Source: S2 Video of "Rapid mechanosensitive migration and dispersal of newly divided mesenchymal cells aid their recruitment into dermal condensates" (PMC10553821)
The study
The authors culture pieces of embryonic mouse and chicken skin, film the mesenchymal cells of the dermis by time-lapse confocal microscopy, and track how individual cells move and divide.

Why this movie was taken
It is part of the basic description of cell movement in unmanipulated dermis. It shows a cultured skin explant from an embryonic day 13.5 TCF/Lef::H2B-GFP mouse, in which H2B-GFP labels mesenchymal cell nuclei, so cell bodies and outlines are not seen. The colours code depth, not different markers: red is the plane closest to the epithelium, green the middle, grey the plane furthest from the epithelium. Single panel. According to the caption, a magenta dot and circle are added to highlight one cell; a small white dot also seen in the last frame is not explained. The printed clock runs from 00:00:00 to 03:50:00 (read as h:min:s); the methods give 10 min intervals for mouse explants. Scale bar 50 µm.

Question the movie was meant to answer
How does the highlighted cell move over time, compared with the cells around it?

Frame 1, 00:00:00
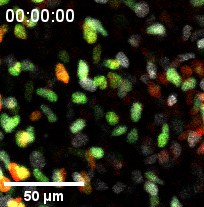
The dermis here is a loose three-dimensional mesenchyme lying beneath the epithelium. Its fibroblast-like cells normally crawl through extracellular matrix by extending protrusions, gripping and pulling the nucleus along, and they also divide. At about this age in mouse skin, Wnt/β-catenin signalling is active in the upper dermis, and hair follicle formation is about to begin, when some of these cells will gather into dermal condensates. The TCF/Lef reporter drives H2B-GFP, which binds chromatin, so each nucleus marks a cell's position. Because H2B-GFP is long-lived, brightness reflects past as well as current Wnt response, and also imaging depth.

The explant is about to show whether one cell travels persistently, wanders or stays put relative to its neighbours; a single frame cannot tell, and no cell is visibly highlighted yet. The cells are dispersed through all three depths, with mostly smooth oval nuclei roughly 8–13 µm long pointing in many directions, so the tissue shows no obvious common alignment. The dark spaces between them probably hold unlabelled cell bodies, matrix and reporter-negative cells. Nuclei that overlap may lie at different depths rather than touch. No nucleus shows a clear mitotic figure, and no compact condensate is evident, so this looks like unpatterned interphase dermis.

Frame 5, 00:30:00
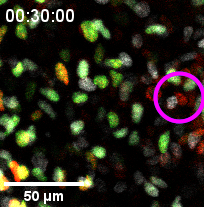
The highlighted cell has probably just moved into the imaged plane nearest the epithelium. Its likely nucleus, close to the circle's centre, becomes distinct only between 20 and 30 min, beside a deeper nucleus that hardly moves. A sideways shift of about 6 µm from a dim nucleus further out could also explain this, so neither its speed nor its path is clear yet.

Most surrounding cells move slowly and keep their neighbours, their nuclei shifting about 1–3 µm in 30 min. Some nuclei change shape: one with a narrow extension becomes a compact oval, as if drawn through a tight gap in the matrix, though rotation in depth would look similar.

Just outside the circle, another superficial cell is probably entering mitosis. Its nucleus rounds up, then its chromatin becomes a clumpy ring about 10 µm across with a dim centre, as expected of late prophase or prometaphase chromosomes. Separating chromatids would confirm division.

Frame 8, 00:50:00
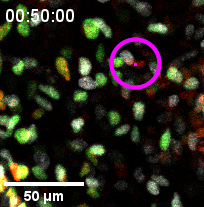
The highlighted cell is now crossing the dermis rapidly while its neighbours almost hold position. The authors' marker follows its nucleus about 20 µm, until it overlaps one end of a mid-depth nucleus, then about 21 µm in a new, turned direction, some 35 µm net in 20 min. Nearby nuclei shift only about 1–3 µm, so tissue drift cannot explain this. Its nucleus stays in the plane nearest the epithelium and ends narrow, stretched roughly along its latest path, as if squeezing between cells. About 2 µm/min is fast for a fibroblast and suggests amoeboid crawling, possibly by an immune cell, but H2B-GFP cannot identify it. Each step is about two nuclear lengths, so continuity rests on the tracking. Such speed makes sideways arrival at least as plausible as my earlier rise from depth.

The ring-shaped nucleus is replaced by a smaller, dimmer one without a convincing second daughter, so that mitosis remains unproven; division along depth could hide it. Elsewhere, a compact bright nucleus is replaced by two small ones about 10, then 15 µm apart and lying either side of a deeper nucleus, probably separating daughters.

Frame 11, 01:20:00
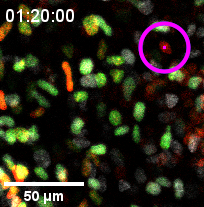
The highlighted cell keeps crawling fast but turns sharply, so it explores rather than heading straight. The marker follows it for about 18 µm, then 11 µm after a turn of more than 90°, then 20 µm in roughly that new direction. This makes about 49 µm of path for only 21 µm of net travel in 30 min. At the slowest step its nucleus has a narrow rear and a front overlapping a deeper, nearly stationary nucleus; it is a compact oval again 10 min later. The nucleus was probably squeezing through a tight gap. Speed, turning and shape change still fit amoeboid crawling, without proving immune identity.

Most neighbours shift only about 1–3 µm, but one slower cell also migrates: its nucleus advances about 6 µm while it stretches from about 15 to 19 µm and thins, perhaps along matrix or through confinement. The two daughters from the 00:40 division lengthen and drift apart from about 15 to 19 µm, so they are dispersing, only far more slowly than the highlighted cell. Many nuclei also gain signal in shallower planes, which suggests shared tissue movement or focus drift rather than individual migration toward the epithelium.

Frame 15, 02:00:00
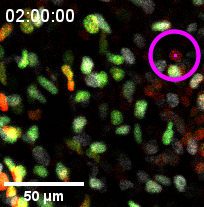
The highlighted cell has shifted from fast crawling to near-pausing. The marker follows its nucleus about 11 µm from 01:20 to 01:30, until it lies close to a brighter, slower-moving nucleus. Over the next 30 min it makes small back-and-forth steps of about 2–5 µm, netting only about 3 µm. Its nucleus first narrows and lengthens, then becomes a rounder profile about 8 µm across, as expected if squeezing has relaxed, though it could be turning end-on. Without clear condensed chromosomes, rounding alone is no sign of mitosis. Stop-and-go crawling occurs in immune cells searching tissue, but fits other migratory cells too. The cause is unknown; contact, matrix or lost polarity are guesses.

The daughters of the 00:40 division now move apart faster. One apparently travels about 11 µm between 01:20 and 01:40 with its nucleus drawn out thin, then becomes compact and nearly stops, although it overlaps a faint nucleus there; the other goes the opposite way and leaves the field. They are about 25 µm apart by 01:30, so recent division is one source of movement here.

Most other neighbours still move only a few micrometres. One nucleus extends a narrower neck, and the previously stretched nucleus becomes waisted while gaining signal in the middle plane, suggesting constriction and tilt, or an overlapping cell.

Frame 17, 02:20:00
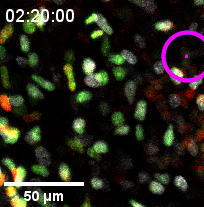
The highlighted cell briefly resumes crawling, then slows and apparently sinks away from the epithelium. The marker travels about 9 µm in the first 10 min, then only 2-3 µm back. Its nucleus loses superficial signal, appears in both the superficial and middle planes, then leaves only a faint middle-plane trace. A nearby nucleus gains superficial signal meanwhile, so focus drift alone is unlikely. Movement in depth means the marker underestimates its path, and the faintness makes tracking less certain.

Another cell clearly divides. Its large nucleus with mottled, probably condensing chromatin at 02:00 becomes a compact bar, consistent with a metaphase plate, then two parallel chromatin bars about 10 µm apart, as in late anaphase or telophase.

Neighbours are not all slow: a nucleus with a narrow leading extension apparently moves about 7 µm that way, then 3 µm more, becoming a smooth oval, probably after squeezing through a gap. The waisted nucleus straightens into one rod, favouring temporary constriction over overlapping cells.

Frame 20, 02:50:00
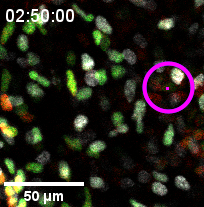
The highlighted cell crawls again, and this run is much straighter than its earlier searching. The marker moves about 8, then 5, then 11 µm per 10 min, netting about 23 of 24 µm of path, so the pause interrupted its motility without ending it. On the way it passes a bright nucleus that shifts only about 1 µm: its faint trace lies on the near side at 02:30, cannot be separated from that nucleus at 02:40, and lies on the far side, weak and elongated, at 02:50. It probably slips over or under this neighbour, slowing there, without displacing it. The 02:40 position therefore rests mainly on the tracking.

The daughter nuclei separate from about 10 to 18 µm, but not at the same pace. One stays put and becomes oval. The other waits until 02:40, then moves about 6 µm away, its nucleus drawn into a thin front with a bulbous rear, probably through a tight gap.

Most neighbours barely move, but two nuclei elsewhere become two-lobed as a small front knob appears and enlarges ahead of a narrow neck, probably squeezing through gaps. A third two-lobed profile is two separate nuclei coming to overlap. Another nucleus moves about 5 µm up to its neighbour.

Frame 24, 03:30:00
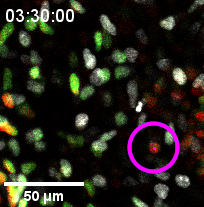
The highlighted cell makes its longest sustained run so far and returns to the plane nearest the epithelium. The marker advances about 8, 16, 15, then 4 µm per 10 min, netting about 38 of 42 µm of path along a gentle curve, so this run is directional. Its faint nucleus is hard to separate from its surroundings at 03:00, then reappears superficially and clearly at 03:10, elongated along the path and slightly waisted. It shortens to an oval and becomes round, about 7 µm across, as the cell slows, again linking nuclear deformation with fast crawling. Nearby nuclei shift only 1–2 µm, so the cell slips between them.

Behind it, another cell is probably starting to die. Its chromatin clumps by 03:10, then its profile shrinks by about half by 03:30 into a very bright, uneven two-lobed body about 7 µm long with a faint separate speck beside it. Shrinkage, uneven lumps and a fragment favour pyknosis, although a metaphase plate seen edge-on is not excluded.

Elsewhere, a two-lobed nucleus passes through its neck: the front lobe grows as the rear empties, it becomes a rod about 16 µm long at 03:20, then shortens against a bright neighbour, some 7 µm further on. This is good evidence for squeezing. The stretched daughter nucleus becomes one compact oval after moving about 7 µm more, while its sister stays put.

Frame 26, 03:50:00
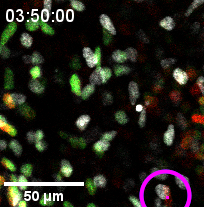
The highlighted cell speeds up again and keeps crawling along its recent heading. The marker advances about 21, then 11 µm per 10 min, netting nearly all of its 32 µm path. Its round nucleus stretches to about 13 µm, slightly waisted, as it passes among three deeper nuclei that barely move, then stays narrow along one of them, probably squeezing through a gap. Over the movie it therefore alternates searching, pausing and directed runs, fitting amoeboid migration, though its identity remains unknown.

The other mover is the daughter that stayed put after the 02:20 division. Its nucleus had hardly shifted for an hour, lengthened by 03:30, and now travels about 10 µm in 20 min as a thin rod some 15 µm long, ending alongside a bright, nearly stationary nucleus. Its sister left at 02:40–03:00, so both daughters paused before moving, for different times, and each thinned its nucleus to do so. Most other cells shift only 1–3 µm.

The condensing nucleus becomes a smooth sphere about 4–5 µm across with a small speck still beside it, and yields no daughters. This favours pyknosis, probably apoptosis, without proving it.

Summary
Embryonic dermis is a loose mesenchyme: fibroblast-like cells crawl through matrix, divide and mostly keep their neighbours. H2B-GFP follows their nuclei in cells that are, or recently were, Wnt-responsive. Most cells stayed local, shifting about 1–3 µm per 30 min and roughly 4–8 µm net from 00:30 to 03:50, of which about 4 µm was a drift shared by the tissue. A few moved 5–12 µm in short bursts.

One cell behaved differently. It covered about 35 µm net from 00:30 to 00:50, turned sharply until 01:20, and nearly paused from 01:30 to 02:00. After a brief move and apparent sinking by 02:20, it ran more directly from 02:20 to 03:50. Its nucleus often lengthened when moving fast and rounded when slowing, consistent with squeezing between cells that barely yielded. Elsewhere, one cell clearly divided between 02:00 and 02:20 and another probably at about 00:40, and their daughters later dispersed in bursts of about 10 µm. Another nucleus condensed into a sphere by 03:50, probably dying. No dermal condensate clearly formed.

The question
The highlighted cell moves much faster and further than its neighbours, but intermittently and with turns. From 00:30 to 03:50 the marker covers roughly 220 µm, about 1.1 µm/min including pauses, for only about 62 µm net because it doubles back. From 00:50 to 03:50 its net displacement is about 85 µm, against a few micrometres for most nearby nuclei, so tissue drift cannot explain it. Even daughters in a burst reach only about 0.5–0.7 µm/min. The 00:50, 02:00, 02:50 and 03:50 frames show this best.

The movie answers the comparison clearly for this cell, and its exact path only partly. Some steps exceed a nuclear length, its faint nucleus is hard to follow at 02:20–03:00, and depth movement is missed. Cell type and cause remain unknown.

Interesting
1. The fast cell may not be a fibroblast. Its speed, stop-and-go searching and faint reporter signal suggest a macrophage or another immune cell, but a specialised or transiently motile fibroblast remains possible. Confidence is low to moderate. Live CD45 or Csf1r labelling alongside PDGFRα would test this, as would macrophage depletion.

2. Division may mobilise otherwise local cells. After the 02:20 division one daughter waited about 20 min and the other over an hour before moving, and the 00:40 daughters also separated to about 25 µm. The study's other recordings of this reporter show daughters pausing and then running too. I am fairly confident of the movement here, less of its cause, with only two divisions. Tracking many daughters against undivided cells, and blocking division, would test this.

3. Nuclear deformation may reveal tight gaps that limit migration. The fast nucleus stretches and rounds again, and one slower nucleus passes lobe by lobe through a narrow neck from 02:40 to 03:30. I am fairly confident of squeezing there, less so elsewhere, because tilt and overlap can look similar. Membrane and matrix labels with finer depth and time sampling would help.

4. One nucleus condenses to a bright 4–5 µm sphere without daughters, probably apoptosis, from normal turnover or from culture or light stress. The fast cell passes about 10 µm from it at 03:10 and moves on, so engulfment is not shown. Confidence is moderate for death and low for cause. A live caspase-3 reporter and unilluminated explants would separate these.

